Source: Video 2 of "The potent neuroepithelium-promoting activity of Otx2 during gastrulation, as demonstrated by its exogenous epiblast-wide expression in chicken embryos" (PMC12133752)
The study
The authors express the transcription factor Otx2 throughout the epiblast, including regions where it is normally absent or low, and follow development by live imaging, RNA-seq and immunostaining.

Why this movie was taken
It is the Otx2 counterpart of a control movie. A cultured chicken embryo was electroporated at stage 4/5 (about 19 h of incubation) with pCAGGS-EGFP, to label epiblast cells, and pCAGGS-mOtx2 (mouse Otx2). Green is EGFP, not Otx2 itself. Single panel, widefield fluorescence, 2x objective, one frame per 10 min; at 6 frames per second, 1 s of film is 1 h. Frames were shifted and rotated to hold the head position and body axis fixed, probably anterior up. The thin vertical line is unexplained. EGFP brightens with time, and later frames saturate. No clock or scale bar.

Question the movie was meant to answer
How do labelled epiblast cells move, and what shape do the tissues they form take over time, when Otx2 is supplied across the epiblast?

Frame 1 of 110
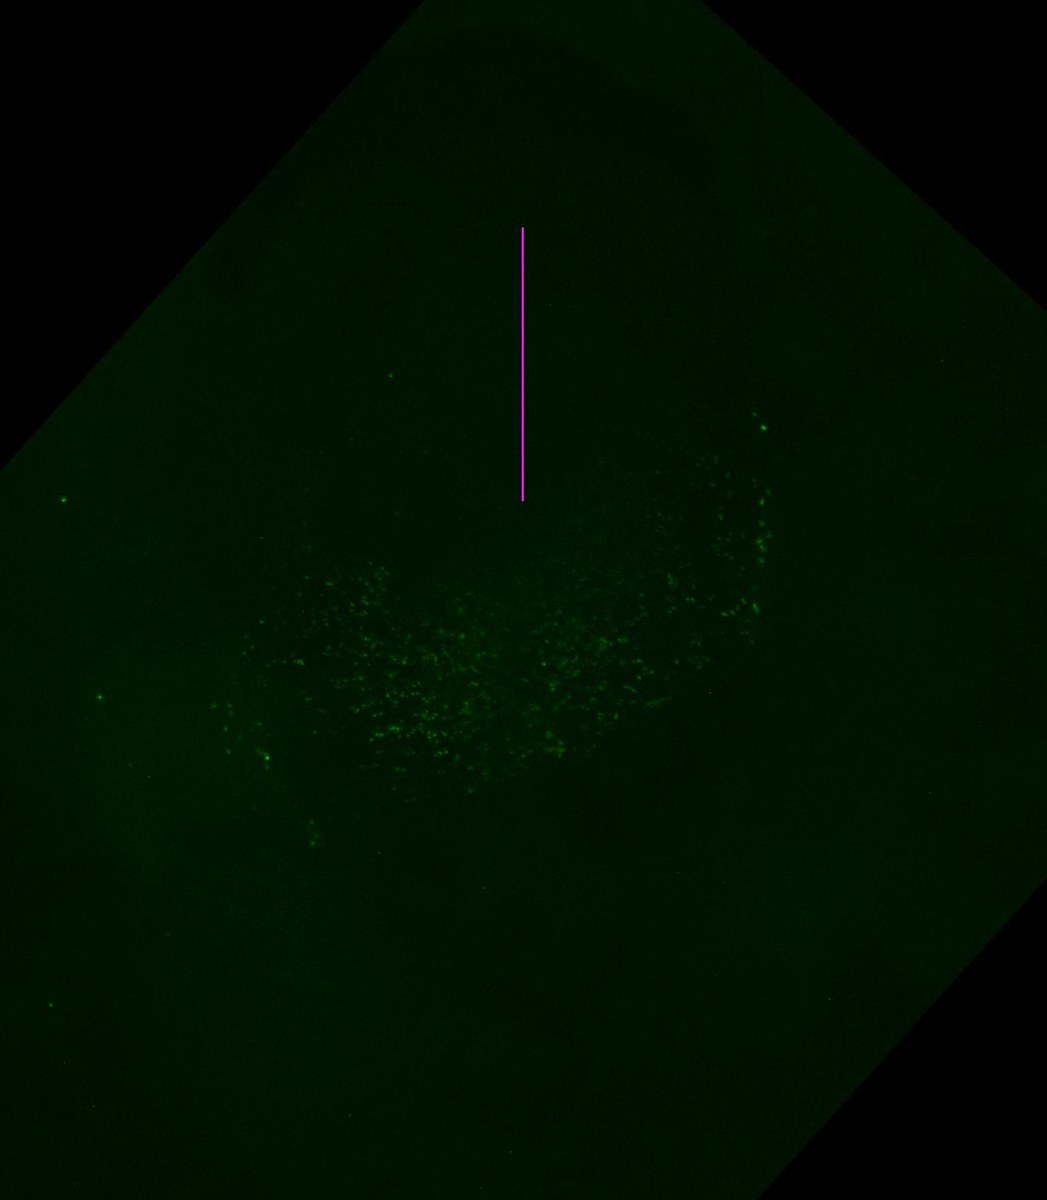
The chick embryo at this stage is a flat disc whose upper epithelium, the epiblast, supplies all three germ layers. Cells beside the primitive streak normally leave the sheet and ingress as mesoderm and endoderm, while those in front of and flanking Hensen's node stay epithelial and converge on the midline to form the neural plate, which then folds into a tube. Otx2 normally becomes concentrated in the anterior epiblast, the future forebrain and midbrain. Here mouse Otx2 is driven in epiblast that would otherwise have little or none, to test whether it changes how cells move and what shape their tissue takes.

Expression is just starting: EGFP is faint and marks hundreds of separate points, single cells or small clusters, in a broad, tilted band across the embryo. On one flank the band reaches forward; on the other only a medial group does, and the outermost labelled cells lie level with the centre or behind it. This unequal mosaic shows which cells took up DNA and have begun translating it, so later left-right differences may partly be differences in labelling. Most probably carry Otx2 as well, but EGFP does not measure its level, and unlabelled cells may simply lack plasmid or be too dim. The labelled cells form no plate, fold or axial strip yet, so this scatter is the baseline for later movement. The node and streak cannot be identified in this channel.

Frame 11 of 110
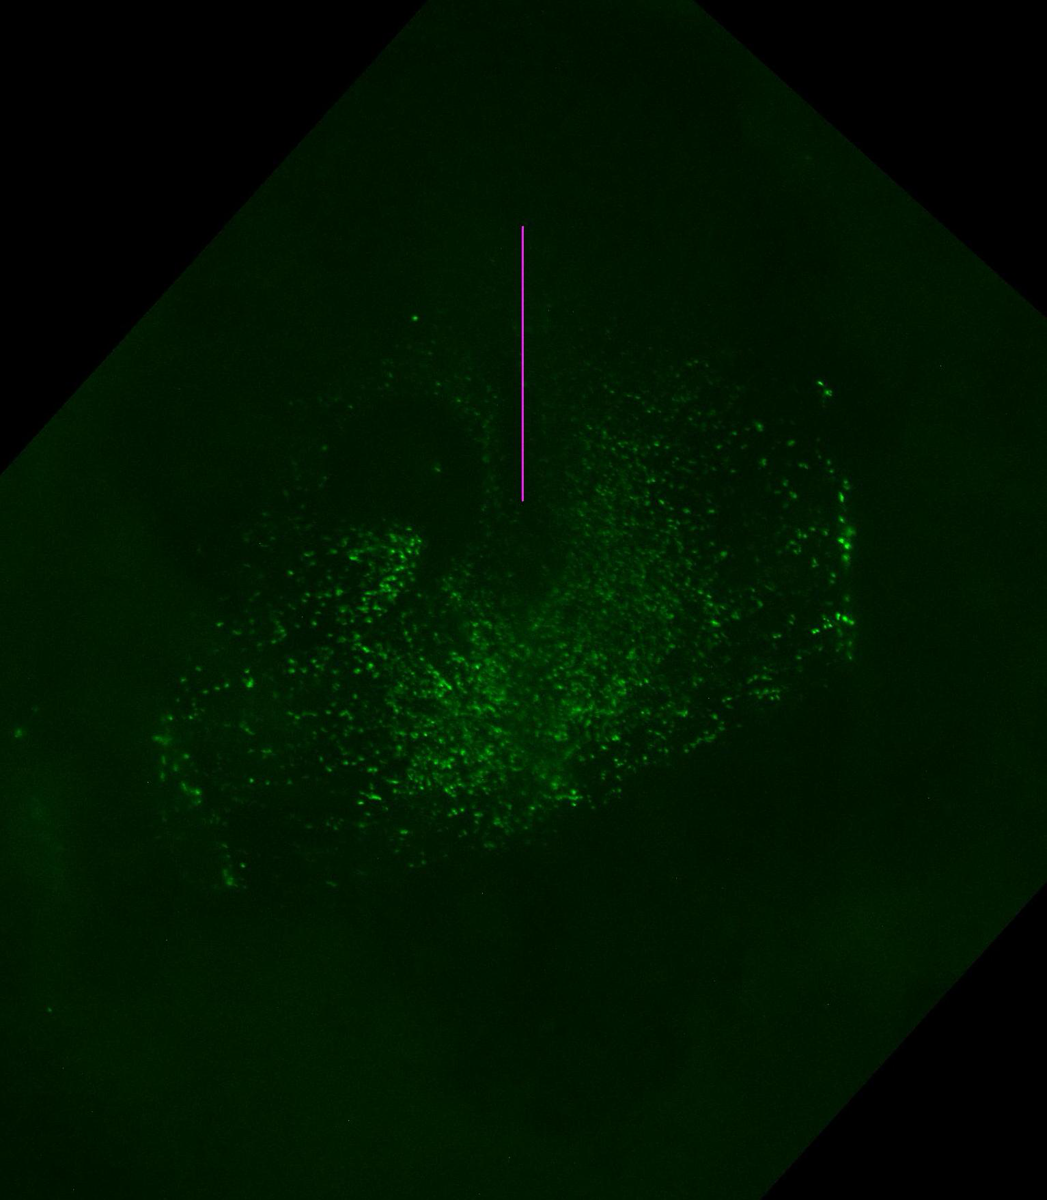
The embryo is accumulating EGFP while its epiblast spreads and begins to lengthen along the axis over about 100 minutes. Many more cells have become detectable in front of the original band and along both sides of a dim axial gap. Some of that forward spread is probably late translation rather than migration.

Groups that can be followed show two phases. In the first 10 minutes the labelled field widens by about 14% and lengthens by about 7%, a jump so sudden that settling in culture probably contributes. Over the next 90 minutes the outermost flank cells separate by only about 10% more, while the field lengthens by about 20%. Labelled cells ahead of the gap, including a tightening group beside a sparsely labelled round patch on one flank, shift forward and toward the midline, while central cells behind it shift backward. Normal chick brain precursors move medially and forward and spinal cord precursors medially and backward (PMC10884098), so this is probably the start of convergence and axial extension.

The dim gap may include the node or axial tissue, but EGFP alone cannot identify it. No fold is visible, and nothing here can yet be assigned to Otx2.

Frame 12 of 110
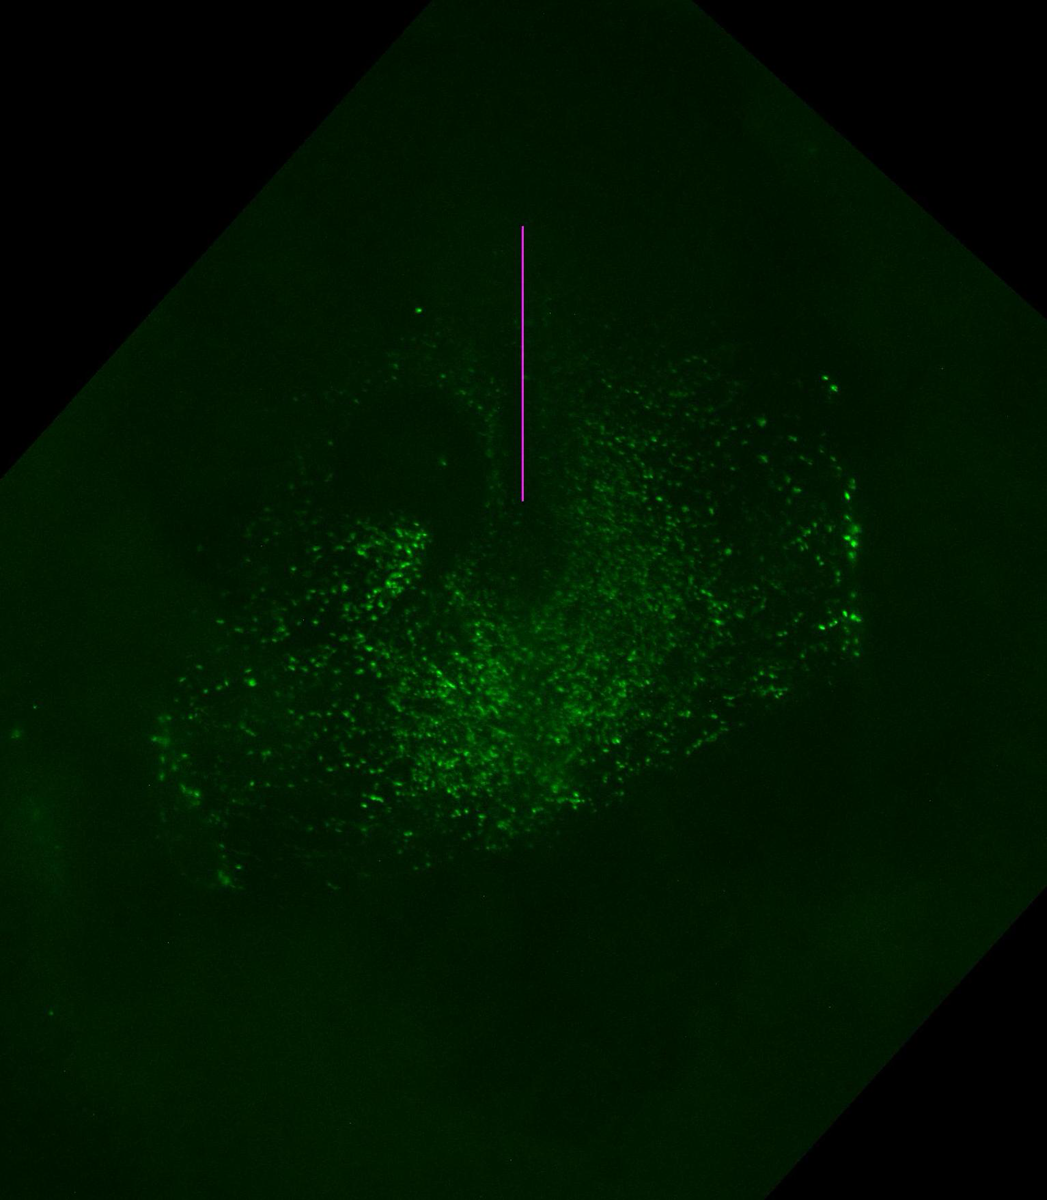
The epiblast keeps nearly the same arrangement over these 10 minutes, but it is still lengthening: the labelled field extends by about 2% along the axis while widening by 1% or less. The sideways change is close to what registration jitter could produce. Distinctive clusters along the flank edges and in the dense central field can be recognised again with much the same neighbours. Over this interval, therefore, labelled cells are mostly carried along with the sheet rather than scattering through it, as expected if they are still joined in an epithelium, although this magnification cannot show junctions.

The tight group beside the sparsely labelled patch shifts slightly forward and toward the midline, and the isolated cell within the patch shifts farther the same way, while central cells behind the gap move slightly backward. Movement in opposite directions along the axis cannot come from a shift of the whole image, so the slow extension is probably real. The axial gap stays open, with no fold or clear loss of labelled cells by ingression. Nothing here yet reveals an Otx2 effect.

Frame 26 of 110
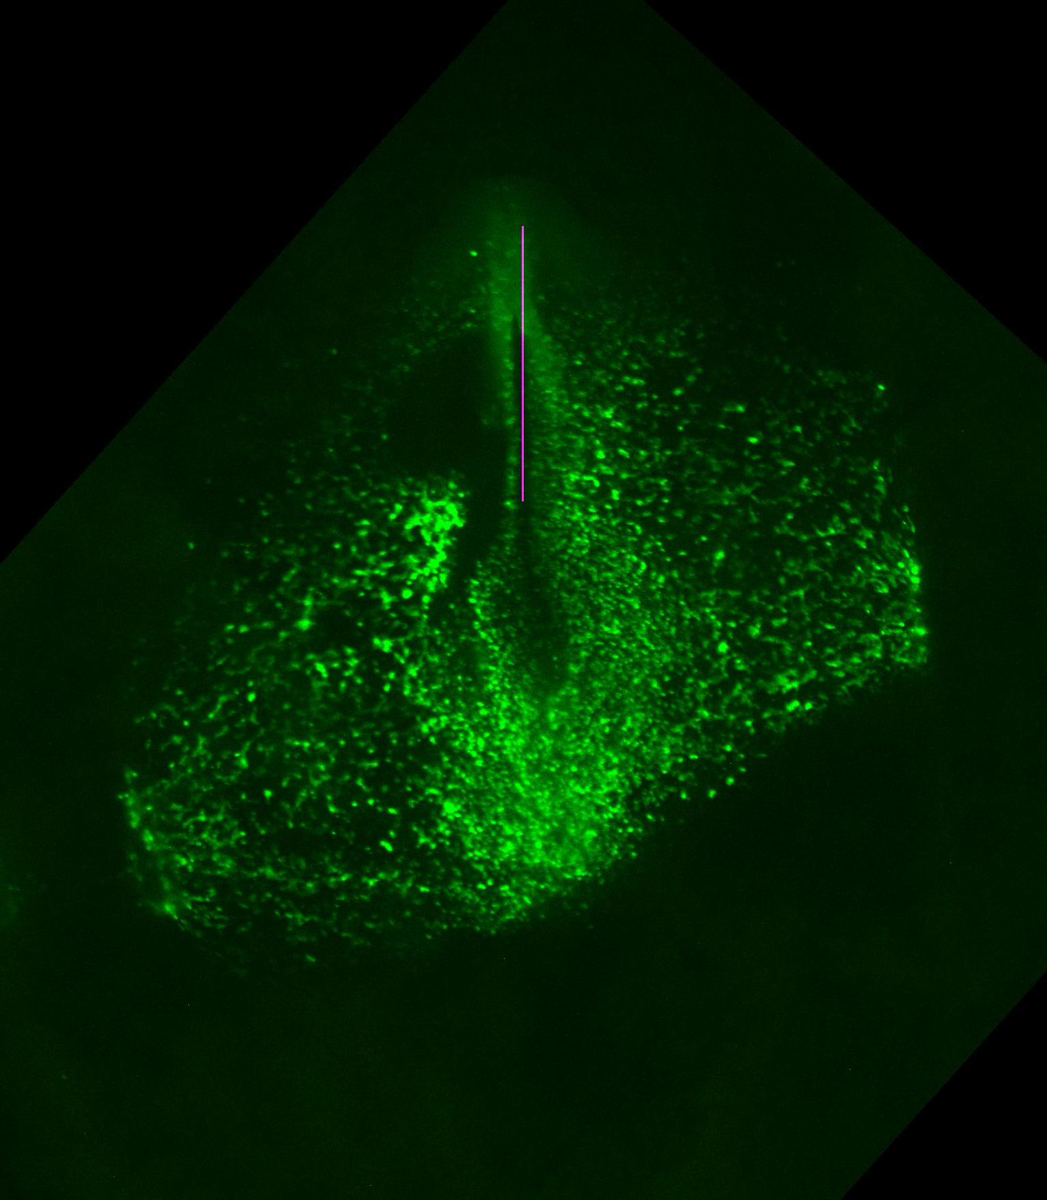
Over these 140 minutes the epiblast draws its medial cells toward the midline and lengthens along the axis, as expected when a neural plate forms. Beside the front of the axial gap, faint scattered cells become two nearly parallel bands that close to between a third and a half of their earlier spacing. The tight flank group and the isolated cell ahead of it also move forward and medially, now giving firm support for convergence, while the outermost cells separate by only about 13%.

With the head held fixed, the wide gap becomes a narrow, tapering slot whose rear end retreats, and midline cells behind it move rearward at a steady or slightly rising rate. This probably reflects node regression and axial extension, with sparsely labelled midline tissue left behind. A diffuse halo around the front of the bands suggests the head is thickening or lifting out of focus; fold closure cannot be confirmed.

Fine, crowded medial cells now contrast with coarser, sparser lateral ones, perhaps prospective neural tissue versus flatter surface ectoderm or ingressed mesoderm. The control embryo at the same elapsed time still has a broad plate around a wide gap, so this narrowing may be early, but one embryo of each kind cannot prove it.

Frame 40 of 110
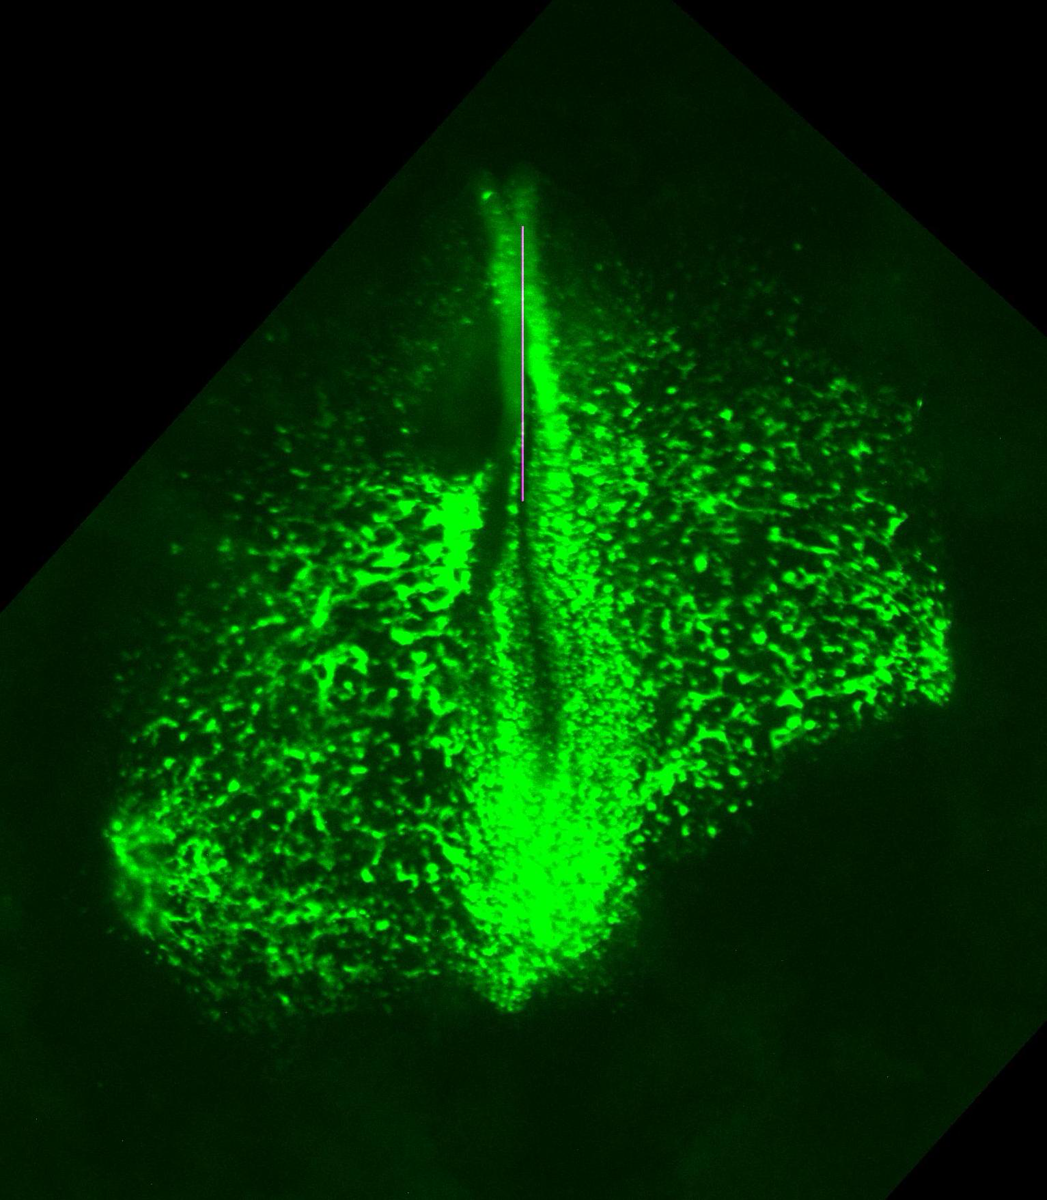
The neural plate is probably narrowing and starting to raise its edges as folds, while its lengthening begins to slow. The two anterior bands draw together until they touch or overlap along much of the head, yet their front tips stay apart. In normal chick embryos the folds first meet near the midbrain while the forebrain end is open, which fits this pattern, but widefield cannot distinguish apposed folds from fused ones.

Farther back, the dense medial field loses roughly a quarter of its width, and the axial slot narrows with it. The control, whose head is already rounder at this time, still has a wider slot between broader plate halves. The trunk plate here is therefore narrow for the stage of its head, in line with the study's description of early neural tube formation at spinal cord level in this embryo.

Midline cells behind the slot still retreat, but by the end only about half as fast as at the start, whereas matching control cells keep most of their speed. Reduced axial extension or node regression could explain this. The outermost flank cells separate by only about 4%, and the tight flank group still shifts medially but no longer forward. Lateral cells look larger and form strands and rings, perhaps stretched surface ectoderm or underlying mesoderm, though EGFP brightening also thickens them.

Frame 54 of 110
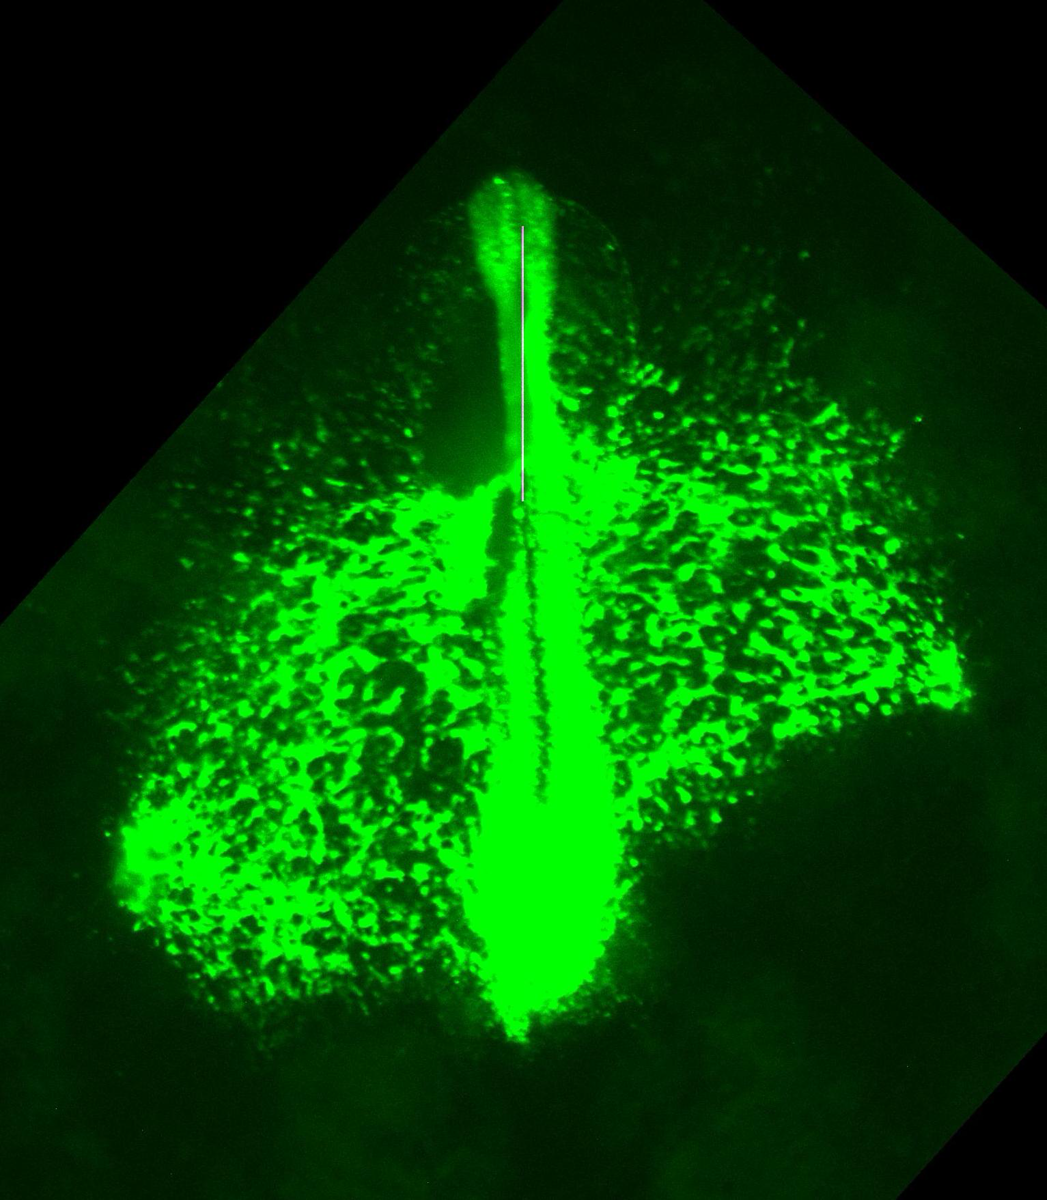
The head end of the neural plate is probably closing into a tube and starting to swell as forebrain. The two front tips, still separate at the start, come together about halfway through these 140 minutes. The joined end then broadens into a rounded bulb wider than the stretch behind it, while a faint contour appears beside the head, perhaps its surface ectoderm lifting clear. In normal embryos the forebrain widens like this as its optic vesicles begin to form. However, apposition cannot be told from fusion here, and out-of-focus light may enlarge the bulb.

Farther back, the medial field loses about a third of its width midway along the slot. Brightening would make it look wider, so this is real convergence or folding. The slot thins to a line, partly through glare, so a closing spinal tube is likely but not proved.

The axis now lengthens much more slowly: the rear tip and the midline cells ahead of it retreat less than half as far as in the previous 140 minutes. Narrowing therefore continues while extension flags, so the two are not simply coupled. Flank margins have stopped separating. The study describes slowed trunk extension after stage 8 in Otx2 embryos, which fits, but the control's rear leaves the field at about the start of this interval and cannot be compared further.

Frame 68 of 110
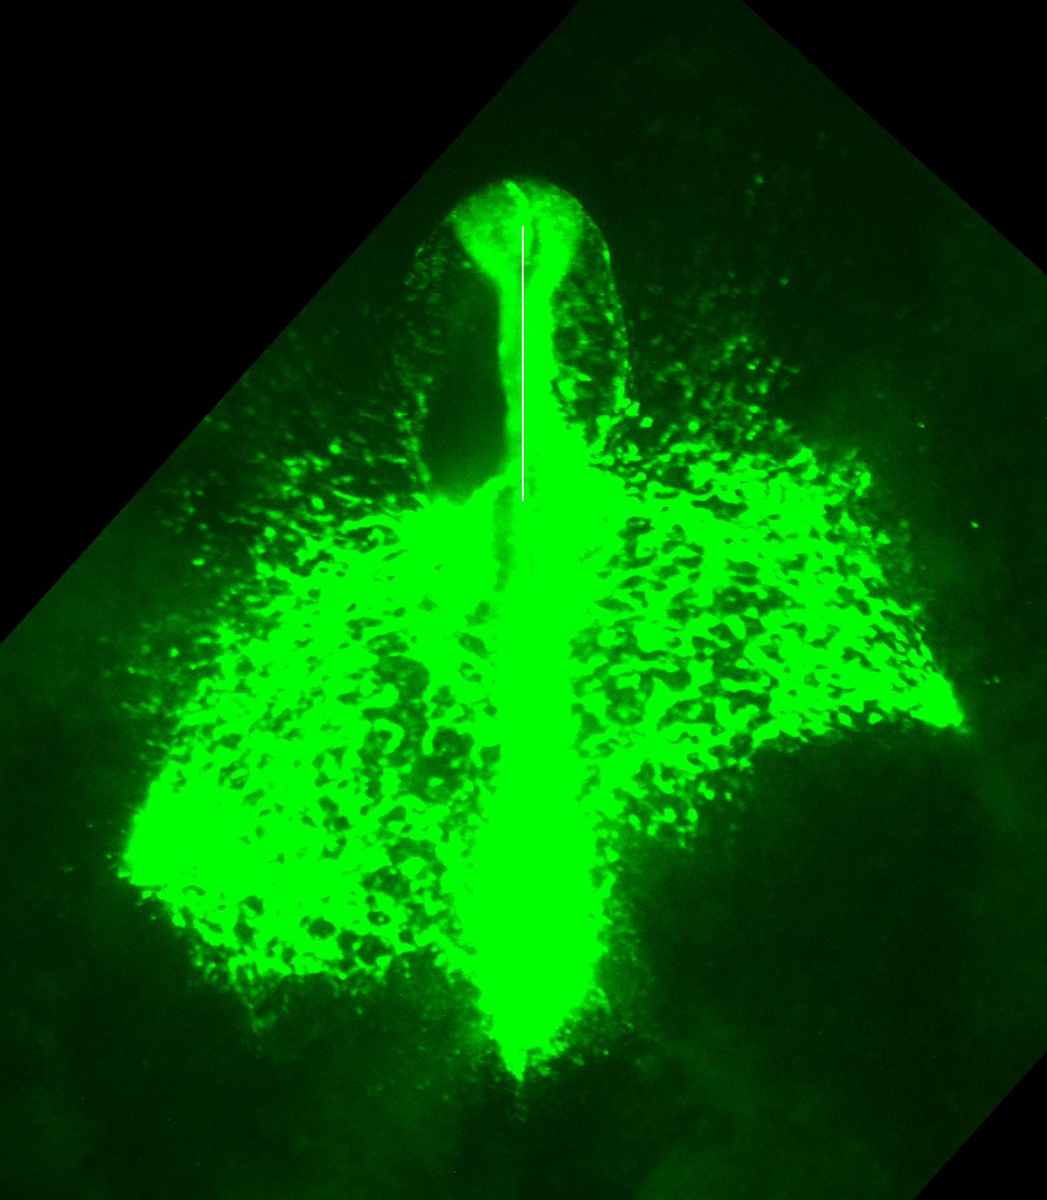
The forebrain is probably starting to form its optic vesicles. The bulb flares to both sides and widens by more than half, while the neural tissue just behind it stays about the same width. Glare would thicken both, so this makes the swelling much more convincing. Late in the interval a narrow dim slit appears inside the bulb beside the midline, with bright tissue on both sides. It is probably a lumen becoming visible or the two walls starting to part, since the surrounding EGFP is brightening rather than fading.

The faint contour, probably head surface ectoderm, sharpens and wraps the front closely, and its flanks reach farther back. Labelled cells at its base move backward and medially, as expected if the head fold is deepening and freeing the head from the sheet beneath.

Behind the head, the medial field keeps narrowing, including its broad rear part, and its tip creeps rearward at about the same low rate as before. The axial slot disappears from view, but saturation alone could hide it, so closure is not shown. The flank margins no longer separate and may draw in by about 2%, close to registration error.

